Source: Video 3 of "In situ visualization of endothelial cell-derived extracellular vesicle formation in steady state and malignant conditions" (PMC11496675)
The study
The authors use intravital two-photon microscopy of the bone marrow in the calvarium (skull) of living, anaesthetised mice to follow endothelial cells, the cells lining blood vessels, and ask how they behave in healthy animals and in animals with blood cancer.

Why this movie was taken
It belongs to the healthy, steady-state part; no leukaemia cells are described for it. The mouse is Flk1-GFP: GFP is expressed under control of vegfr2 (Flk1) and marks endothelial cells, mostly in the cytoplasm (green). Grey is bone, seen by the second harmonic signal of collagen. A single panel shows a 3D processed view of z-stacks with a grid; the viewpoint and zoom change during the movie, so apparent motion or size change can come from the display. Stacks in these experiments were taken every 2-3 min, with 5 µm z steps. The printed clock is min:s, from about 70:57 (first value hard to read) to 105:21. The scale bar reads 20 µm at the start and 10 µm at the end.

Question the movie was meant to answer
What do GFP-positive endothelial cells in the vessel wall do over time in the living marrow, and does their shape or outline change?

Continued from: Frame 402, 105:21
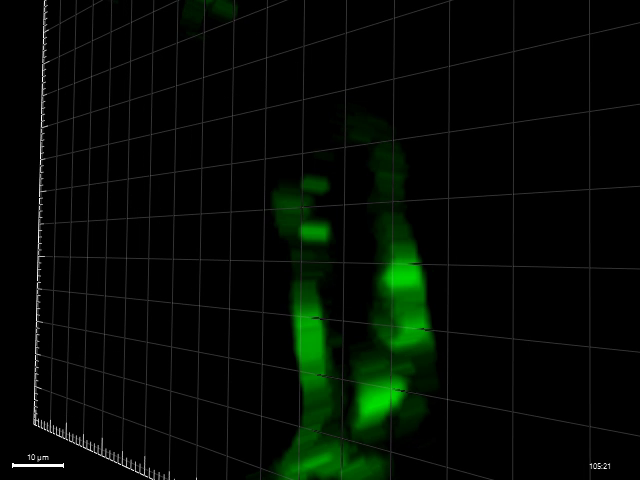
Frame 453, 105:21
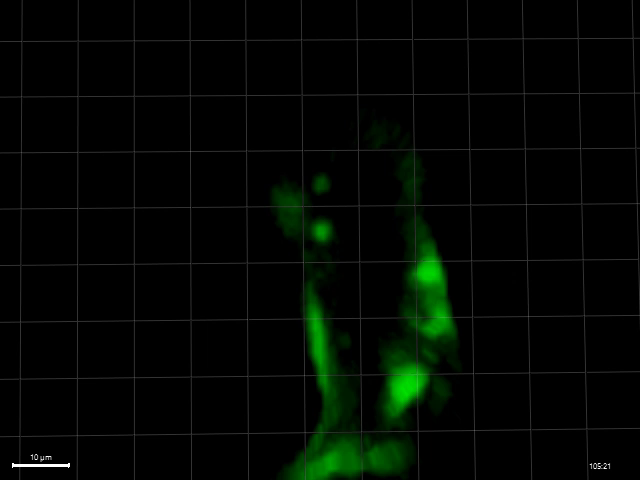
The endothelium does not change: the clock stays at 105:21, and the last stack only turns back to face-on, so the limb's thinning and the vesicle's rounding are not cell behaviour. Face-on, the limb beside the vesicle is only about 2–3 µm thick along its bright stretch, as expected for flattened endothelium, although optical blur sets much of that width. The compact mass on the opposite limb is some 6–8 µm across, which fits a thicker cell body, but no nuclear marker confirms it.

The vesicle, about 3 µm wide, is as thick as the wall itself, so it holds a sizeable parcel of endothelial cytoplasm. It and the second speck lie close to the line continuing from the limb's bright segment, which could suggest thick spots within a very thin wall. The companion projection at this time argues against that: the wall bows outward there, leaving the vesicle some 6–7 µm inside it.

Overall, the movie supports an anchored endothelium that blebs and appears to shed vesicles into its lumen, without clear sprouting, migration or vessel-wide change.

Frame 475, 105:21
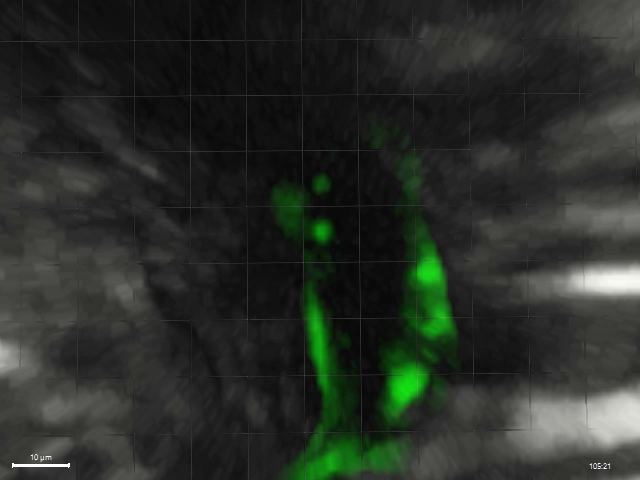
The endothelium does not change: the clock stays at 105:21 and only the collagen signal returns, so no matrix has formed around the vessel. Both limbs, the compact mass, the vesicle and the second speck match the previous view, and the faint GFP beside the compact mass is merely harder to see against the grey.

The bone signal puts these cells back in context. They occupy a collagen-poor pocket, presumably marrow, with the strongest collagen signal some 15–20 µm from the lumpy limb and only weak signal closer in. No collagen bundle crosses between the limbs, which fits a vessel lumen, and the vesicle lies in that collagen-free space beside the wall. A vesicle there could later be carried by blood or taken up by other cells; neither is seen here.

The grey streaks radiate from the centre of the view, as expected when a stack stretched in depth is seen in perspective, so they do not show fibre direction.

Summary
Endothelial cells form the thin marrow vessel wall that blood cells cross, and VEGFR2 signalling and actin help regulate their survival and shape. Here Flk1-GFP shows promoter activity and fills the cytoplasm; it does not report receptor signalling. Two GFP-positive limbs meet at a stem in a collagen-poor pocket beside bone. A companion projection of the same vessel shows that they are opposite walls of one tube, though blood is unlabelled.

From 70:57 to 105:21 the limbs stay joined to the stem and about 15–20 µm apart. On the lumen side of one limb, a bump appears by 79:42, fades, returns by about 92:30 and becomes a distinct knob at 94:36 and 96:47. At 98:59 the knob is gone and a GFP-filled body lies 6–7 µm farther along in the lumen. It is against the limb at 101:10, set apart again at 103:14 and still nearby at 105:21, about 3 µm across. A smaller second body brightens farther along. The authors describe the movie as extracellular vesicle formation, and in the projection they label the bleb at 96.75 min and the vesicle at 98.90 min. Later changes at 105:21 are only display turns and zooms, and the still stretches before it are held stacks.

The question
Yes. The endothelium stays anchored, with no clear migration or sprouting, but its luminal surface blebs and appears to release a cytoplasm-filled vesicle. Comparing 94:36, 96:47, 98:59 and 105:21 shows this best. Stacks came about every 2 min 9 s, so the pinching-off falls between samples and a thin tether cannot be excluded. The rendered vessel rests on about one optical plane. The dimming of the arc, stem and limb tip, and the near-gap in the wall, are mostly explained by depth drift: the projection keeps this wall continuous, and its collagen signal changes over the same minutes. The vesicle brightens against that trend and is separate in the projection too. What triggers release, and what the vesicle does, is not tested here.

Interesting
1. The vesicle does not wash away: it stays within a few micrometres of the wall from 98:59 to 105:21, and in the companion recording a body remains near this site to about 131 min. It may adhere to endothelium, hang by a thread or sit in slow flow. I am fairly confident that it is a real, separate body and unsure what holds it. A plasma dye for flow, a membrane reporter and 1 µm steps taken every few seconds would separate these.

2. At about 3 µm it overlaps the size given for apoptotic bodies, 1–5 µm (PMC10301899), but the parent wall does not fragment during the movie, which favours release from a living cell. Confidence is moderate. Large vesicles with mitochondria occur in normal mouse marrow (PMC11906356). Annexin V or a caspase reporter, together with a mitochondrial dye and following the parent cell for hours, would test this.

3. The bump at 79:42 and the knob at 94:36 arise at nearly the same place, so one stretch of endothelium may bleb repeatedly before a vesicle detaches. Confidence is low, because a 5 µm step could hide or reveal a bleb. Faster, finer stacks with actin and membrane reporters would show whether a bleb retracts and re-forms, and whether the second small body arose in the same way.

